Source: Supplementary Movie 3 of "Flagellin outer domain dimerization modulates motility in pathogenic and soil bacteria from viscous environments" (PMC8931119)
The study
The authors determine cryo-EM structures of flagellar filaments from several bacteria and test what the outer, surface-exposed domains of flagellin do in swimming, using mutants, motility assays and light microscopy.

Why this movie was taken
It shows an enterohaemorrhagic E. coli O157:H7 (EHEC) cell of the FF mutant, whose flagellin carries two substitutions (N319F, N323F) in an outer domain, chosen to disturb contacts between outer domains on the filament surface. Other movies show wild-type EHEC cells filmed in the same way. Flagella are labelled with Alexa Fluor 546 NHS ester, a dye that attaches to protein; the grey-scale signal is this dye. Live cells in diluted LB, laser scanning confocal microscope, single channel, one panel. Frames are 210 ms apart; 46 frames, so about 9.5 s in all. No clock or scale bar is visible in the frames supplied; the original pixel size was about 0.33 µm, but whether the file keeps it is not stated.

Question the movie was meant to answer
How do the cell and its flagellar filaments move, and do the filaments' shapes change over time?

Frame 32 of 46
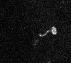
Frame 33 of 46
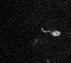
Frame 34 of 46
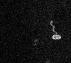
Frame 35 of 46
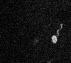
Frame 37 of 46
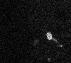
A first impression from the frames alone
The whole cell pose recurs about every 8 frames (~1.7 s), so the wobble may be an ordered gyration. Seen: cells 8 frames apart look alike. In pairs 29/37, 30/38, 32/40, 33/41 and 34/42 the filament direction agrees to within about 50 degrees, and to about 10 degrees in the last three. The body's long axis also leans the same way within each pair. 31/39 and 35/43 match less well. Outline repeats too: a smooth wave with upturned tip (32, 40), a flat shaft with bright upturned tip (33, 41), closely spaced bends (34, 42). Earlier, 5 and 13 match in filament direction and body lean, and the filament is lost at both 7 and 15. The notes treat the 80-degree body swings as undersampled wobble. Inference: if body roll and filament spin were fast and unrelated to the orbit, body lean and wave phase should differ from one orbit to the next. Recurrence suggests one coupled three-dimensional gyration, or roll and spin rates nearly commensurate with it. The match breaks down by 38/46, and only about two clear orbits exist, so chance is possible.

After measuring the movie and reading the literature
Mutant cell circles; body lean seems independent
One mutant bacterium repeats its pose about every eight frames mainly because it circles, pushed by its filament; its body lean does not strictly follow the circle, and its filament's apparent wavelength changes with the direction it points, perhaps because the microscope scans line by line.

What is missing comes first: no stopped filament, rotated scan or wild-type cell was measured, and my permutation tests for loose body coupling had little power.

The reader noticed that this flagellin-mutant cell looks alike eight frames apart and asked whether its wobble is one ordered gyration. The recurrence is partly real. No frames are duplicated. The filament turns clockwise in 13 of 14 steps of frames 29-43 and returns after 7-8 frames. Body lean agrees in 5 of 7 pairs there but differs by 60-76 degrees in the other two, and the agreement is not significant (p=0.08). Outline is most alike at lag 8 in that window, but not over the whole movie (p=0.68).

The turning looks like circular swimming. The body moves away from the filament in 27 of 29 steps, and sideways motion scales with turning rate (r=-0.82). In the seven steps that turned the other way, sideways motion reversed in only four. Circling near surfaces is well known in E. coli (PMC4438609); nearness to a surface is inferred here. A second FF cell, in Movie 6, circles every ~15 frames for 2.2 turns.

Body lean is not strictly tied to the circle. Between frames 39 and 40 the filament turns 8 degrees and the body about 80; frames 4 and 12 match in filament direction but not lean. A loose coupling remains possible. Chance, or a wobble sampled too slowly, would also give the matches, though the wobble peak (p=0.025) is absent in frames 1-28.

Apparent wavelength follows where the filament points, in both FF cells measured: crowded bends upward, long waves downward, rank correlations 0.87 and 0.84. That is seen. The cause is inferred: a laser scanning confocal draws lines one after another while the filament spins, so a wave running towards the scan is compressed. The slopes imply at least about 37 and 52 Hz, which is plausible. Against it, some level frames of Movie 6 pointing the same way differ two-fold in wavelength, six fits sit at the ceiling, and only three frames here point down. Real shape switching may therefore contribute. Direction explains only 12% of the outline similarity, and a small lag-8 excess (p=0.03, six pairs) is unexplained.

The passages and figures read (Figs 6-8) do not report the recurrence or scan distortion; Movies 3 and 6 are cited for frequent polymorphic switching. What is left as new is modest: two tightly circling mutant cells, and a caution that some shape change in these two movies may come from the scanner. The paper's counts were not re-tested.

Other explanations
(a) One coupled 3-D gyration with lean locked to orbit: ~15%. For: 5 of 7 lean matches. Against: 39-40; 4/12 and 35/43 have filaments within 6 and 20 deg but leans 78 and 60 deg apart; fixed body-filament angle R=0.22, p=0.51; same-direction pairs p=0.19 (29-43), p=0.57 (all 66 pairs). Power was low: a planted lock with 20 deg jitter was found in 9% (lag 8) and 27% (same-direction) of trials, so those p values do not exclude it.
(b) Aliased wobble nearly repeating at 8-9 frames, or chance, as the reason for lean matches: ~75% together, not separable. For: body periodogram peak 0.35 cycles per frame in 29-43 (p=0.025), third multiple near 8.6 frames; two orbits only. Against: no peak in frames 1-28 (p=0.57) or all frames (p=0.24).
(c) Real switching of filament shape as main cause of wavelength change: ~25%. For: the paper reports it; level frames of Movie 6 differ at the same direction; frames 18-21 look different. Against: it should not follow direction on the image, as seen in 2 of 2 cells.
(d) Filament spin phase locked to the orbit: ~7%. For: lag-8 outline excess beyond direction (p=0.03, residual +0.05 to +0.08, the largest of the lags tested). Against: pairs 4/12 and 5/13 show no excess; at ~37 Hz it would need sub-percent stability over 1.68 s.
(e) Repeated or spliced frames: excluded, 0 of 46.

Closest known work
Nearest opened: PMC4438609, E. coli swims in circles near surfaces, clockwise at a solid wall and counterclockwise at a liquid-air interface. Same: circling pusher. Left as new: only that two FF-mutant cells circle very tightly; nearness to a surface here is inferred.
PMC6126814 (opened): Salmonella body wobble from flagella pushing the body off axis. Same: wobble expected. Differs: bundles, no orbit comparison.
PMC13289718 (abstract only): point scanners distort moving scenes. Same mechanism class; no flagella.
PMC4686982 (abstract only): precession of rotating flagella.
PMC8931119 (source, opened): reads shape changes in Movies 3 and 6 as polymorphism.
Two searches returned no paper on scan distortion of confocal flagellar waveforms; that is a limited search.

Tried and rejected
First body-axis tracker too coarse, replaced by upsampled multi-threshold fit checked on overlays (frame 46 lean uncertain by 19 deg). Filament angle for dim frames 2, 9, 18, 20, 21, 36 set by eye and frame 28 dropped. Body permutation tests kept but flagged low powered. The first version of this report said outline repeats 'mainly' because of direction and that sideways motion reverses with the turn; both were too strong and are narrowed here. The label was changed from artefact because the scan cause is untested while the circling is seen.

